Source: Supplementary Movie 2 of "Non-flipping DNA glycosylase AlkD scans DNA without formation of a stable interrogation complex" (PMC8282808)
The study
The authors track single, fluorescently labelled DNA glycosylase-family proteins (AlkD, its structural homologue AlkF, and an AlkF mutant, AlkF-Δpos) on DNA in a flow cell, to compare how they scan DNA. No cells are filmed; the proteins are purified.

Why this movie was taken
It shows example recordings of wild-type Bacillus cereus AlkF, joined one after another, so the molecule followed may change during the movie. AlkF carries the dye ATTO-647N and appears as a bright spot on a noisy grey background. The 12 kbp lambda DNA is unlabelled and not visible; it is held stretched between the coverslip and an optically trapped bead. Imaging is HILO fluorescence at 30–75 frames per second. Tracks were drawn with TrackMate; the magenta circle appears to mark the detected spot and the red line its path. The yellow box is not explained. The printed clock reads 0.0 s in the first frame and 5.9 s in the last. Scale bar 1 µm.

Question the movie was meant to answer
How does a single AlkF molecule move, if at all, while bound to DNA, and does its movement vary over time?

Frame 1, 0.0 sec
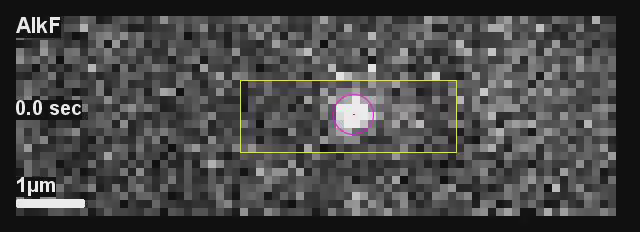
The system is a single molecule of AlkF, a small bacterial protein built from HEAT-like helical repeats, on an otherwise bare DNA duplex. Its relative AlkD excises alkylated bases. In earlier work, AlkF showed affinity for branched DNA but no clear glycosylase activity, so its cellular role is less settled. Such proteins face a search problem: find rare sites among a vast excess of ordinary base pairs. In other DNA-binding proteins, loose electrostatic contact with the backbone permits thermally driven sliding or hopping, while tighter contact slows or halts the protein to inspect the duplex. No ATP is needed, so steps should go both ways. The movie asks whether AlkF scans like this, and whether it keeps one mobility or switches between several.

At time zero AlkF is probably already bound to the unseen DNA. Its dye gives one compact spot about half a micrometre wide, roughly the optical blur of a point emitter, whereas a free protein this small would cross more than a micrometre during one exposure and smear into the background. Sticking to the glass is not excluded. One spot cannot prove one molecule either, and with no path yet drawn, its mobility is unknown. On stretched DNA, 1 µm spans roughly 3 kbp, so even subpixel shifts would cover many base pairs.

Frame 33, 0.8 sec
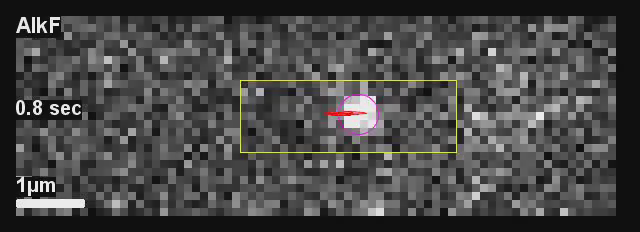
AlkF is moving along the DNA in both directions, as expected for a thermally driven search without a motor. Within about 0.1 s the protein shifts roughly 0.35 µm, then reverses repeatedly, and at 0.8 s it sits less than 0.1 µm from where it began. Its path spans about 0.6 µm, near 2 kbp on well-stretched DNA, but strays only a few hundredths of a micrometre sideways, so a linear track, presumably the duplex, guides it. That makes the earlier worry about sticking to glass unlikely, and the lack of net drift argues against flow pushing it.

The path reaches nearly its full length by 0.3 s and then retraces the same stretch. One short random walk can do this by chance, but AlkF may be held to a local region, or lengthwise DNA fluctuations may contribute. Tight sliding and brief hops would look alike here. No long pause is evident yet.

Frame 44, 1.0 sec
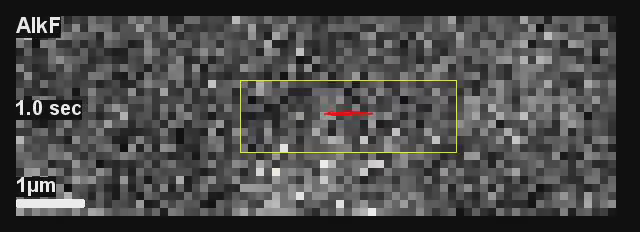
AlkF keeps diffusing back and forth along the DNA, then its signal disappears. The protein first pushes about 0.1 µm past its earlier limit, lengthening the explored stretch to roughly 0.7 µm (about 2 kbp), then works back about 0.35 µm with another brief reversal. Still no long pause appears. Because the boundary gave way only slightly, a loosely held region and an ordinary short random walk both remain possible.

By 1.0 s the spot is gone, having been bright within about the last 50 ms. Such an abrupt loss supports a single dye-bearing molecule, though display saturation could hide earlier dimming. AlkF may have let go of the duplex, whereupon three-dimensional diffusion would blur it away, or its ATTO-647N may have bleached or blinked while the protein stayed bound; a cut to the next recording is also possible. The visible track therefore gives only a minimum bound time, about 1 s. The faint haze nearby, shifting between frames, is probably unbound or out-of-focus labelled protein, but nothing links it to this molecule.

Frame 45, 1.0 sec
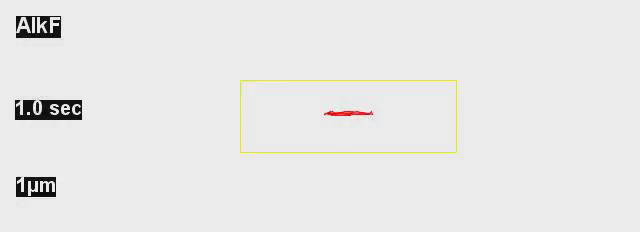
AlkF cannot be followed here: the field has become uniformly pale and lost its camera noise while the clock stays at 1.0 s, so this is probably an inserted break between recordings rather than a burst of fluorescence. The finished path is unchanged, still about 0.7 µm long and nearly confined to one line, so it adds no new movement by the protein.

The order does refine the last note: AlkF's spot had already vanished against ordinary camera noise, with the same path still overlaid, so a cut to another recording is now an unlikely cause of the loss. Release from the DNA, or bleaching or blinking of the dye, remain the likely explanations and cannot be told apart here. If another recording follows, its spot should be treated as a separate binding event, and any difference in mobility could then reflect variation between molecules rather than one AlkF switching modes.

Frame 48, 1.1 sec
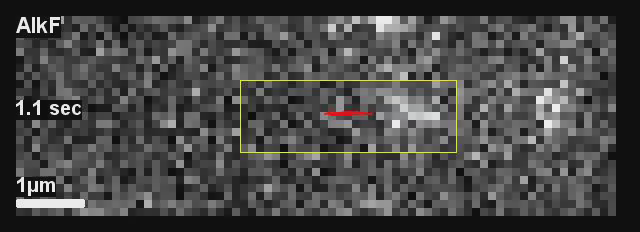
A new recording appears to have begun, so this field should no longer be read as the stretch of DNA that the first AlkF was scanning. The blank lasted about 0.07 s and whitened even the frame around the camera field, which no burst of fluorescence or lamp light could do, so it is an inserted break; the clock simply counts on through it. The unbound or surface-attached material has changed with it: a bright body now sits at the edge of the field, more than 1 µm off the line, where the first recording had none. The 0.7 µm path is carried over as a drawing and says nothing about the protein now in view.

AlkF is not yet visible as a compact spot. A faint, ragged patch of fluorescence lies roughly in line with the old path, about 0.6 µm beyond one end, with another farther along. These may be labelled proteins in solution or slightly out of focus, or AlkF smeared by fast motion on the duplex; neither patch is tracked, and one frame cannot show binding. Whether the first molecule had released, bleached or blinked therefore stays unknown, because its recording has ended.

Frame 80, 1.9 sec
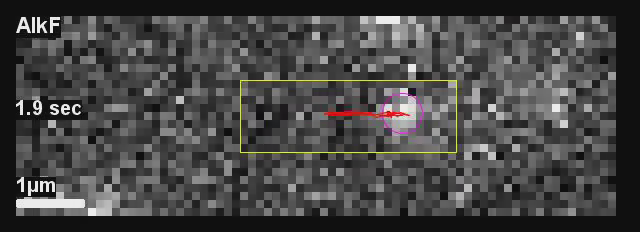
AlkF in this second recording scans its DNA quickly in both directions, then becomes almost still for about 0.3 s. A faint spot is first tracked at 1.1 s. By 1.3 s the protein has moved inward about 0.35 µm and back out; it next runs about 0.6 µm inward by 1.5 s and returns part of the way. These steps suggest about 0.4 µm²/s, and the track spans about 0.6 µm (near 2 kbp). Twice, near 1.4 and 1.5 s, its spot smears along the line for a single frame and tracking drops out, as expected when a bound protein moves during the exposure, so a missed detection here need not mean release.

Between about 1.55 and 1.8 s AlkF stays within 0.15 µm, an apparent 0.02 to 0.03 µm²/s, before drifting outward again. At the average rate of this track, chance would produce so tight a hold only about once in a hundred such tracks, so this is fairly good evidence that one AlkF can slow down. Closer contact with the backbone is a probable cause, while brief sticking to the glass cannot be excluded. Because the recording is new, its position next to the old path does not show that the two proteins used neighbouring DNA.

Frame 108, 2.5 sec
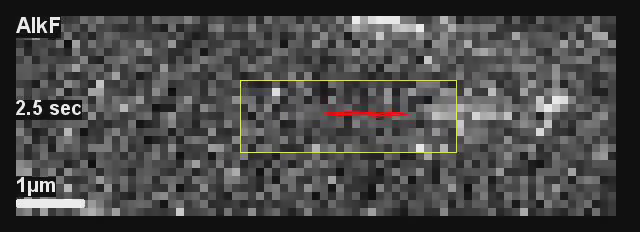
AlkF resumes wide-ranging diffusion and covers about 1.15 µm (3 to 4 kbp) within this one track. The protein moves about 0.45 µm inward by 1.95 s, hovers within roughly 0.3 µm until 2.1 s, then jumps about 0.4 µm between consecutive frames. It lingers near the far end, reached by 2.3 s, and then runs about 0.9 µm back the other way in just over 0.1 s. Confinement to a small region is therefore unlikely for this molecule.

From 2.0 to 2.4 s these displacements suggest about 0.6 µm²/s, against a few hundredths in the hold before 1.8 s, so AlkF probably left a closer contact for looser sliding or short hops. Small and large steps alternate, as in a random walk, and no motor is needed. A bright patch 0.4 µm off the line at 2.2 s joins the body at the edge of the field, and is gone by 2.3 s without visible effect on AlkF.

The compact spot is lost at about 2.45 s, still bright in the preceding frame. Haze on the line beyond the path has been there for much of this recording, so the faint streak at 2.5 s is weak evidence for a fast-sliding AlkF. Release, bleaching and blinking all remain possible.

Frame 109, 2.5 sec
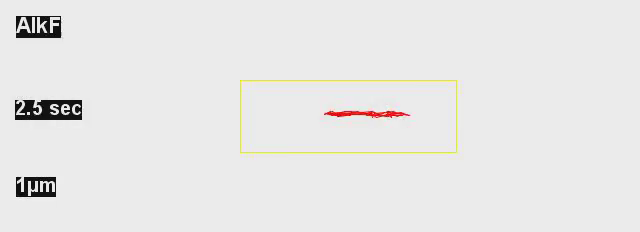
AlkF's behaviour cannot be read here, because this is a second inserted break between recordings: the blank covers even the frame around the camera field and carries no camera noise. The drawn path has not grown, so it adds no movement by the protein.

The AlkF followed since 1.1 s therefore ends its record with its spot lost for about 0.1 s of ordinary camera noise. The track gives a minimum bound time of about 1.3 s, which should not be added to that of the first molecule. The finding of wide-ranging diffusion survives, because this protein crossed most of its range between 2.0 and 2.4 s within a single track, after having stood nearly still from about 1.55 to 1.8 s. Why the spot disappeared remains unresolved, since the recording stops before a blink could have recovered.

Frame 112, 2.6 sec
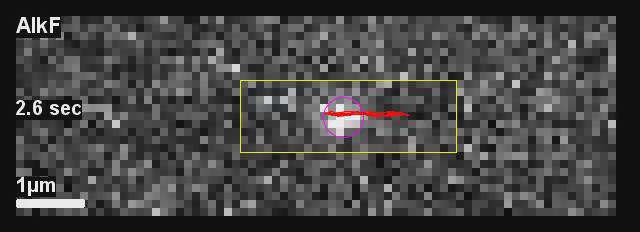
AlkF is visible on a DNA line again by 2.6 s, as a compact spot about 0.3 µm inside one end of the stretch drawn so far. The protein is probably bound, since free AlkF would blur across an exposure. Its centre lies only a few hundredths of a micrometre off the drawn path, within what noise in locating the spot could produce.

This is most likely a separate binding event in a third recording, rather than the last molecule recovering from a blink: the bright bodies that stood at the edges of the previous field are no longer there. The familiar position favours no particular DNA sequence, because clips were probably aligned on the DNA before joining, and the path left by earlier molecules is only a ruler here. One position cannot show whether AlkF is pausing or diffusing quickly.

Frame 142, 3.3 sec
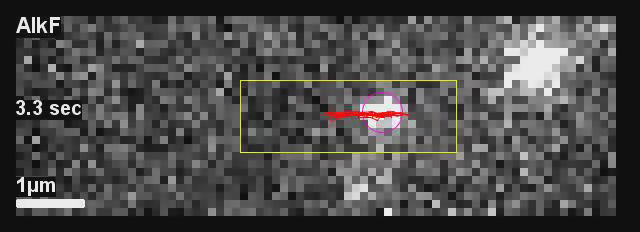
AlkF in this third recording diffuses widely in both directions, so it was not stably paused at 2.6 s. The protein first moves back about 0.2 µm, then runs about 0.85 µm outward by 2.9 s. It works back about 0.5 µm by 3.1 s in uneven shifts, with a brief reversal on the way, and returns by 3.3 s. Its own track spans about 0.85 µm (some 2.5 kbp), and the spot stays fairly compact throughout.

These shifts suggest 0.4 to 0.5 µm²/s, close to the average of the two earlier recordings. Fast, loosely bound scanning therefore recurs in what are probably three different molecules, so it looks like AlkF's ordinary behaviour here rather than one unusual event. No hold as tight as that between 1.55 and 1.8 s appears in this interval.

A bright, ragged body enters the field at 3.3 s, over 2 µm from AlkF. It is perhaps a cluster of labelled proteins in solution, and it does not visibly disturb the bound protein.

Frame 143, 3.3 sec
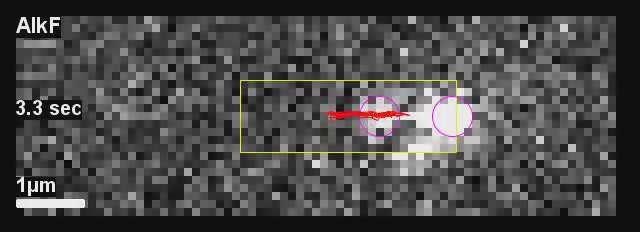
AlkF apparently stays bound and barely moves, while a much brighter fluorescent body arrives beside it. The tracked protein is within about 0.07 µm of its last position, near the uncertainty in locating it, and its brightness is about the average for this track, so nothing suggests release.

The ragged body seen over 2 µm away has probably moved here, about 1.5 µm between consecutive frames (roughly 0.02 s). That is fast, but still shorter than the displacement expected of a freely diffusing protein this small, so a cluster of labelled AlkF in solution, perhaps helped by residual flow, is a reasonable guess. It now lies about 0.6 µm beyond the end of the path, on the DNA line, and is detected as a second spot. It could have touched the duplex, but it is broad and spreads well off the line, so passing by is more likely. The path has not extended to it, and any switch of the track to this body should not be read as AlkF jumping along DNA.

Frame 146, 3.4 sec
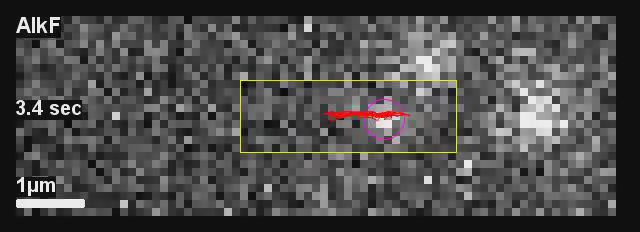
AlkF stays near one place on the DNA, making only small shifts, while the brighter body passes without visibly settling on the duplex. The tracked protein moves about 0.12 µm toward the end of its path, hardly shifts, then comes back less than 0.05 µm. Those steps suggest roughly 0.1 to 0.15 µm²/s, part of it localisation error, below the 0.4 to 0.5 µm²/s of the preceding interval. Closer contact with the backbone could slow AlkF this way, but a lull of four frames does not establish a slow mode.

Fluorescence briefly broadens and brightens around AlkF, probably because the body overlaps it, then a compact spot alone remains. That fits passing by, though the overlap could conceal one AlkF replacing another and bias the first shift. By 3.4 s diffuse patches lie well off the line and about 2 µm farther along it, perhaps the same material dispersing or other proteins. AlkF's own spot has by then faded to little more than half its usual brightness, which could be dye flicker, motion blur or the start of its release.

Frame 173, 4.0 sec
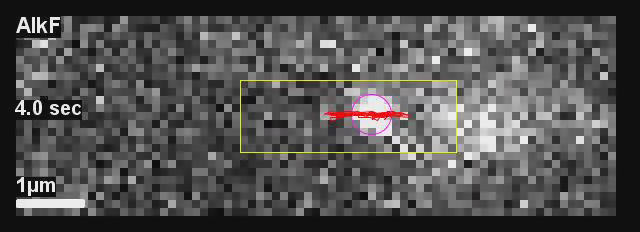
AlkF's first track in this recording breaks off, and a different molecule has probably landed on the DNA, where it moves slowly. The dim spot vanishes from the line just after 3.4 s. A faint one appears at 3.5 s about 0.35 µm away, at the end of the path, and in the next frame a spot at least 40% brighter stands about 0.5 µm back along the line. Both are then visible together, some 0.5 to 0.9 µm apart, until about 3.6 s, when the fainter one is lost. The faint spot may be the original AlkF, and the bright one a newcomer. The newcomer could carry two dyes or be a small cluster; the slow phase of one molecule would not raise its brightness so abruptly.

The bright protein stays within about 0.24 µm (some 700 bp) for 0.5 s, at 0.07 to 0.1 µm²/s, against 0.4 to 0.5 for the dimmer spot before 3.4 s. The contrast is real, but it most likely separates two molecules rather than two modes of one. Closer contact with the backbone, a larger complex or brief interaction with the glass could each slow it. Haze beyond the path returns by 3.9 s without visibly displacing it.

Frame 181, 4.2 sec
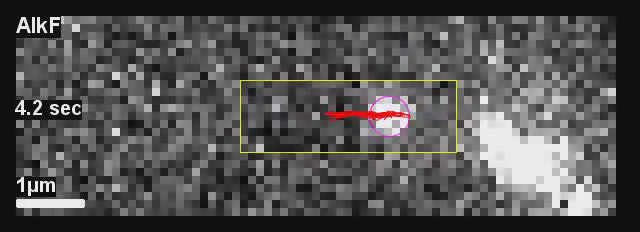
AlkF, still the brighter molecule that appeared at 3.5 s, drifts out of the short stretch where it had lingered. The protein shifts about 0.1 µm back by 4.1 s, then moves outward in a run of steps no larger than 0.1 µm. It ends about 0.35 µm (roughly 1 kbp) from its turning point, inside the old 1.2 µm path and in line with it. This movement makes firm sticking to the glass unlikely.

The pace over these few steps is near 0.2 µm²/s. Diffusion at a constant 0.1 µm²/s or so would produce both the earlier lingering and this drift often enough, so no release into a looser mode needs to be invoked. Several same-way steps occur by chance in a random walk and need no motor.

Bright, irregular bodies appear off the line at 4.1 s, gone almost at once, and about 2 µm away at 4.2 s, probably labelled clusters in solution. AlkF shows no clear response to them.

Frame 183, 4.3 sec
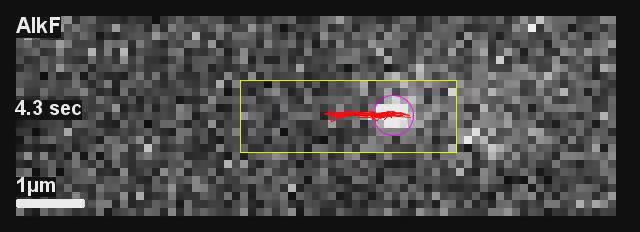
AlkF stays bound to the DNA and almost stops advancing after its last outward step. The protein creeps about 0.06 µm (some 200 bp) the same way in 0.05 s, close to the error in locating it, and is now about 0.25 µm inside the path's limit. The fast run of another molecule at 2.0 to 2.4 s would typically give about 0.25 µm in this time, so this fits the slow diffusion shown since 3.5 s, though two small steps could be chance. Its spot remains compact and bright, with no sign of release.

The large fluorescent body on the far side vanishes almost at once, leaving faint haze. That speed, with its elongated slanting outline, fits a bright aggregate smeared as it crossed the thin illuminated layer better than a settled cluster. AlkF's steadiness during its passage suggests that neither strong local flow nor contact with the DNA disturbed it.

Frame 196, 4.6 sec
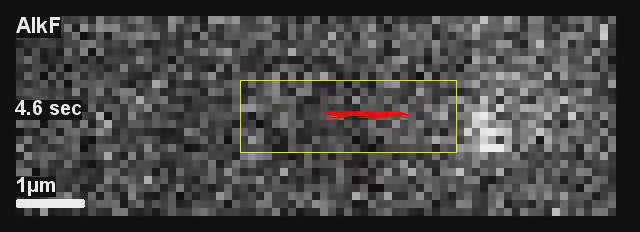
AlkF continues slow, two-way scanning, drifting back inward before its signal is lost. The protein barely moves at first, then covers about 0.3 µm (near 1 kbp) by 4.5 s in small, uneven shifts. From 3.5 s onward its displacements grow as expected for diffusion at about 0.1 µm²/s, four to five times slower than the dimmer molecule tracked before 3.4 s. Reversing once more argues against flow or firm sticking to the glass.

The spot drops to about half its brightness for one frame and is gone by 4.6 s. Such an abrupt loss fits one emitter bleaching, blinking or leaving partway through an exposure, although clipping of the display leaves two dyes possible. With no streak left on the DNA line, fast sliding is less likely. Because this molecule probably arrived at 3.5 s, its minimum bound time is about 1.1 s.

The haze beyond the path, about 0.15 µm off its line, persists in nearly one place, so it is probably a slow or surface-attached cluster rather than passing protein.

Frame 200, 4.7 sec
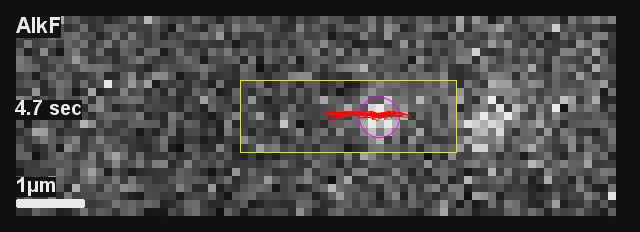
AlkF is on the DNA line again by 4.7 s, as a compact spot about 0.45 µm inside one end of the drawn stretch, after a third inserted break. As with the earlier blanks, this one whitens even the frame around the camera field, so a fourth recording probably starts here. The spot is some 40% dimmer than the one lost at 4.6 s, which makes a different molecule, or different illumination, more likely than the same AlkF recovering from a blink. The protein is probably bound, since free AlkF would blur away.

The surroundings are unchanged this time: the haze beyond the path stands within a few hundredths of a micrometre of its former place. The third and fourth recordings therefore probably show the same field, and perhaps the same DNA, at different moments. That steadiness also supports surface attachment of the haze.

The drawn path has not visibly changed across the break. Its zigzag was left by earlier molecules, so it tells nothing about how this AlkF moves, and no diffusion rate can be drawn from one position.

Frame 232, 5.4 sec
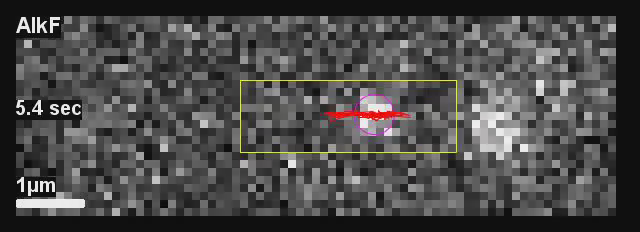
AlkF in the fourth recording stays bound and scans both ways within a local stretch. The protein hardly moves at first, shifts about 0.15 µm outward by 4.9 s, works back roughly 0.4 µm by 5.2 s, then turns again, ending less than 0.1 µm from its start. It covers about 0.4 µm (1.2 kbp) in 0.7 s, at about 0.07 µm²/s, several times slower than the fast scanning in the first three recordings.

The slowness resembles that of the brighter molecule followed from 3.5 to 4.6 s, yet this spot is clearly dimmer. Slow scanning therefore does not depend on being an unusually bright, possibly multiple, complex, which favours closer contact with the backbone. Since both slow tracks come from what is probably the same field, a property of this particular DNA or its tension could also contribute.

Other bodies pass at 4.9 s, about 1 µm along the line, and at 5.2 s, about 1 µm off it. Neither has an evident effect on AlkF. The haze beyond the path flickers but keeps its place, as expected of something attached to the surface.

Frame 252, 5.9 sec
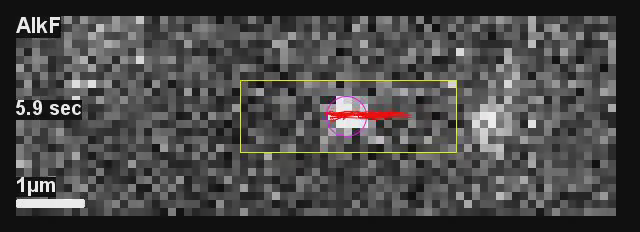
AlkF breaks out of the local stretch it had been scanning, crosses the DNA quickly, then slows almost to a stop. Most of the move comes in a few frames: the protein travels about 0.45 µm by 5.5 s and another 0.2 µm by 5.6 s, reaching within about 0.1 µm of the path's other end. It turns back about 0.2 µm, then stays within about 0.13 µm (some 400 bp) from 5.65 s until the last frame. That is roughly 0.5 to 0.7 µm²/s outward, then about 0.02, near the error in locating it.

The local tethering I allowed for last time now looks unlikely. The sequence suggests that one AlkF changes mobility, probably by alternating between loose and closer contact with the duplex. It is suggestive rather than firm: diffusion at this track's average rate gives so large a jump, or so quiet an end, about once in ten tracks. The spot also dims for one frame just before the jump and is slightly brighter afterwards, so replacement by another molecule is not excluded. AlkF is still bound when the movie ends, giving this track a minimum bound time of about 1.2 s if it is one protein.

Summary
AlkF is a HEAT-like-repeat protein that probably holds the DNA backbone loosely enough for thermal motion to carry it along the duplex without ATP. The movie joins four recordings, separated by blank frames at 1.0, 2.5 and 4.6 s, so these breaks are not events in the life of one protein. In every recording AlkF moves back and forth along one line with only 0.02 to 0.03 µm of sideways scatter, as expected on stretched DNA. In the first (0.0 to 1.0 s) it explores 0.7 µm at about 0.6 µm²/s. In the second (1.1 to 2.4 s) it scans, holds still from about 1.55 to 1.8 s, then covers 1.15 µm (3 to 4 kbp). In the third, a dim AlkF scans 0.85 µm at 0.4 to 0.5 µm²/s until 3.4 s; a brighter, probably different molecule then appears and moves at about 0.1 µm²/s until 4.6 s. In the fourth, AlkF scans slowly, moves quickly at 5.5 s, then almost stops. Each spot's loss could be release, bleaching or blinking.

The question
AlkF moves along DNA in both directions, consistent with one-dimensional diffusion; the reversals before 1.0 s and the crossing from 2.0 to 2.4 s show this clearly. Its movement does appear to vary with time. The best evidence within one track is the hold within 0.15 µm at about 1.55 to 1.8 s, between runs of about 0.4 and 0.6 µm²/s; constant diffusion would give it about once in a hundred tracks. The jump and near arrest after 5.4 s agree, but chance could produce either about once in ten. The slow phase from 3.5 to 4.6 s differs clearly from the movement before it, but probably belongs to another molecule. Slow and fast molecules may therefore coexist with switching. The movie cannot establish discrete modes or distinguish sliding from hopping, and all rates assume the printed clock holds for every recording.

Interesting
First, two spots share the DNA line for about 0.1 s near 3.5 s, the brighter one arriving just after a bright body passed. A cluster might have delivered a protein to the DNA, or the timing may be coincidence (low confidence in delivery, moderate confidence in two molecules). Labelling AlkF with two dyes of different colour, and counting bleaching steps, would test this.

Second, the bright and the dim slow molecules come from what is probably the same field, recognisable by a fixed haze beside the DNA. A local property of that DNA, such as tension, damage or nearness to the glass, could slow AlkF (low confidence). Measuring many molecules on each of several DNAs at controlled tension and height would separate this from switching by the protein.

Third, bright, broad bodies pass near the DNA, notably at 3.3 and 4.2 s. They may be AlkF clusters, but dye aggregates or debris fit too (moderate confidence that they are not single proteins). Mass photometry or size-exclusion chromatography, plus a dye-only control, could identify them.

